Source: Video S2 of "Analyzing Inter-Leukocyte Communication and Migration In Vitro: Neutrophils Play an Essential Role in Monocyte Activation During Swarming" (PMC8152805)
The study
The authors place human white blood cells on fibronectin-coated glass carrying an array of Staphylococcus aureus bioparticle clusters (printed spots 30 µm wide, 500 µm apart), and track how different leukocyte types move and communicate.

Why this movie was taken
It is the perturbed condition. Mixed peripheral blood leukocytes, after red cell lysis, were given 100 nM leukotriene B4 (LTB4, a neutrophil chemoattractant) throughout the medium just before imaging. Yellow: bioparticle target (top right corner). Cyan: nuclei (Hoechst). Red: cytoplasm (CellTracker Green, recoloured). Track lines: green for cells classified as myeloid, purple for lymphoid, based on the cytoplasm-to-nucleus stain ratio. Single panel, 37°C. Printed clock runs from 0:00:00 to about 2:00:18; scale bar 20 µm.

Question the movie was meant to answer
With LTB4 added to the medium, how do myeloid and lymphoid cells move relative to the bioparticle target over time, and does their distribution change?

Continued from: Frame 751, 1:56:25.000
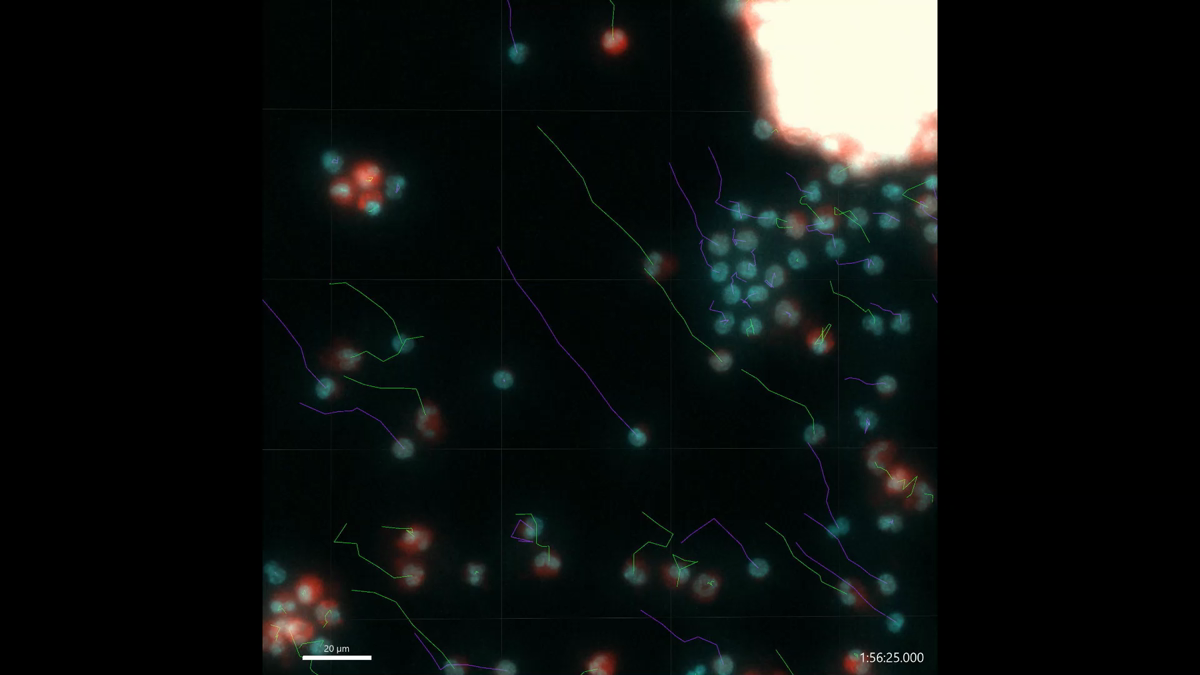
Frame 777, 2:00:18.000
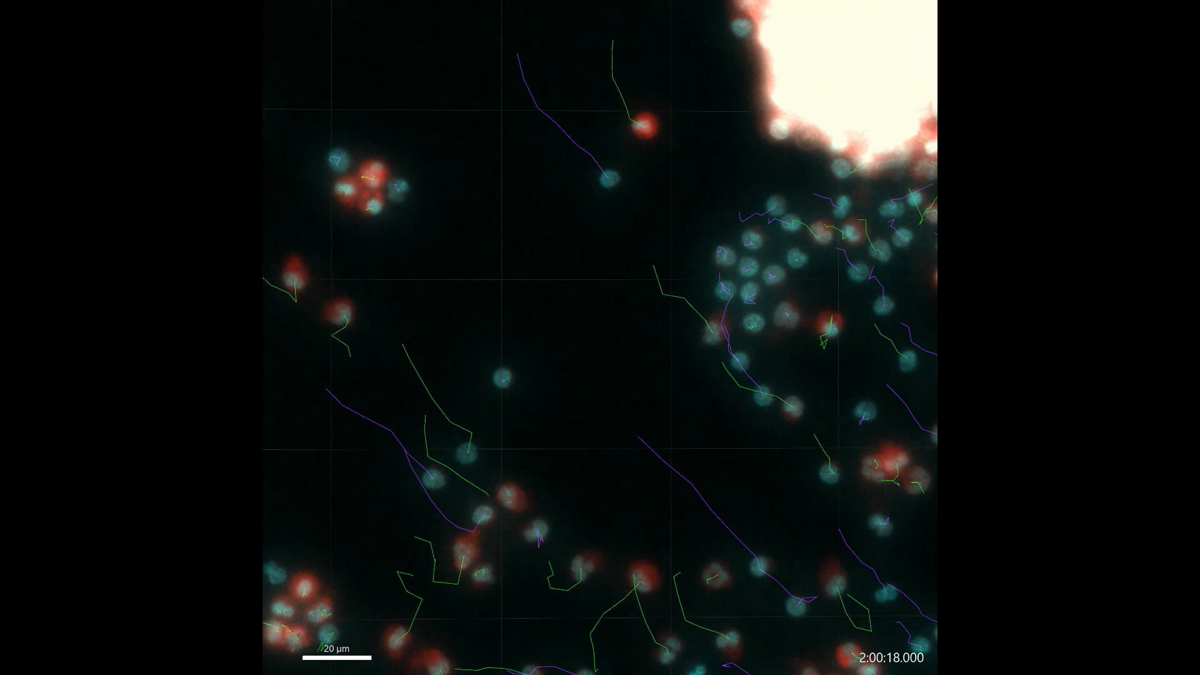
The swarm ends as a compacted plateau. Its outline barely changes, and a pale nucleus already seated at its lower-left rim shifts only about 4 µm inward, probably held by adhesion to its neighbours.

The compact-nucleus patch is a leaky trap: its core holds, but two lymphoid cells leave its lower-left tip and file downslope behind a myeloid-tracked cell, while others leave its right side. Their gliding paths, up to about 50 µm, suit flow with uneven adhesion. One lymphoid cell left of centre never shifts. Active myeloid crawling continues: one cell at the far left climbs about 14 µm against the drift. The upper-left myeloid group keeps its attached lymphoid cells, supporting contact adhesion.

Overall, myeloid cells accumulated on the bacteria despite uniform LTB4, so flooding the medium did not abolish guidance, while lymphoid cells collected nearby without clearly joining. The movie does not report LTB4 itself: the swarm could be adding LTB4 above the background, cells could be degrading the added lipid, or other cues could guide them. Whether LTB4 slowed or weakened swarming needs the untreated movie.

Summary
In other work, neutrophils touching bacteria release LTB4 and other cues that recruit neighbours into a swarm. Here LTB4 is already everywhere, so it can stimulate crawling but might mask its own gradient. From the start myeloid cells crawled at about 7 µm/min without a shared heading. They reached the target by about 8:30, clustered there by 12:20 and formed a compact mass by 26:08, probably held by adhesion, with phagocytosis unproven. From about 18 minutes, once a cluster existed, open-field myeloid cells advanced toward it at about 4 µm/min on average, suggesting swarm-made cues. The bias later weakened and many cells headed elsewhere. The visible mass kept enlarging, by about 40% between 1:08 and 1:52, then levelled off. Away from bacteria, myeloid aggregates repeatedly formed and dissolved. Lymphoid cells mostly glided along parallel paths, best explained by flow with uneven adhesion. Compact-nucleus cells gathered beside the mass, about twenty by 1:40:53, and formed a leaky patch below it by 2:00:18.

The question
With LTB4 added, myeloid cells still accumulated on the target: scattered at 0:00:00, clustered at 16:18, compact at 27:31 and part of a larger mass at 1:08:22 and 2:00:18, while the open field thinned. They first wandered, then approached with a partial bias. Lymphoid cells ended up nearby without clearly entering. In the one untreated field, myeloid cells initially moved more slowly (about 3 µm/min), clear approach came at about 24–32 minutes instead of 16–24, and half the bioparticle signal was covered at about 21 minutes instead of 14. Added LTB4 therefore did not delay swarming here and may have hastened it, mainly by raising motility. The treated field started with more myeloid cells per area, however, and there is one field of each. Drift, display saturation, misclassified tracks and targets cut off by the field edge also limit causal claims. The published captions name this file as the LTB4 condition.

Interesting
1. The compact-nucleus patch at 2:00:18 extends well below the visible mass. Flow against an obstacle may not be its main cause: in the untreated field, where lymphoid cells hardly drift late on, compact cells were also about three times denser 20–45 µm from the mass than farther away. Cells might be caught by adhesion, chemokines or unseen material such as extracellular DNA. The pattern is clear, the cause uncertain. Tests: stop flow, stain extracellular DNA, add DNase, block chemokine receptors and identify the cells with CD3, CD19 and CD56.

2. Myeloid aggregates away from bacteria cycle, as in the rosette that opened around 24–26 minutes and re-formed by 27:31. LTB4-primed Mac-1 adhesion competing with crawling could explain this. I am confident of the cycling, not the mechanism. Tests: block CD18 or BLT1 and compare aggregate lifetimes with untreated cells.

3. Lymphoid cells stay attached to the upper-left myeloid group from about 1:45 to 2:00:18 while others glide past. Selective adhesion is plausible but rests on very few cells. Tests: identify the attached cells, then block L-selectin/PSGL-1 or LFA-1/ICAM-1 under controlled flow.

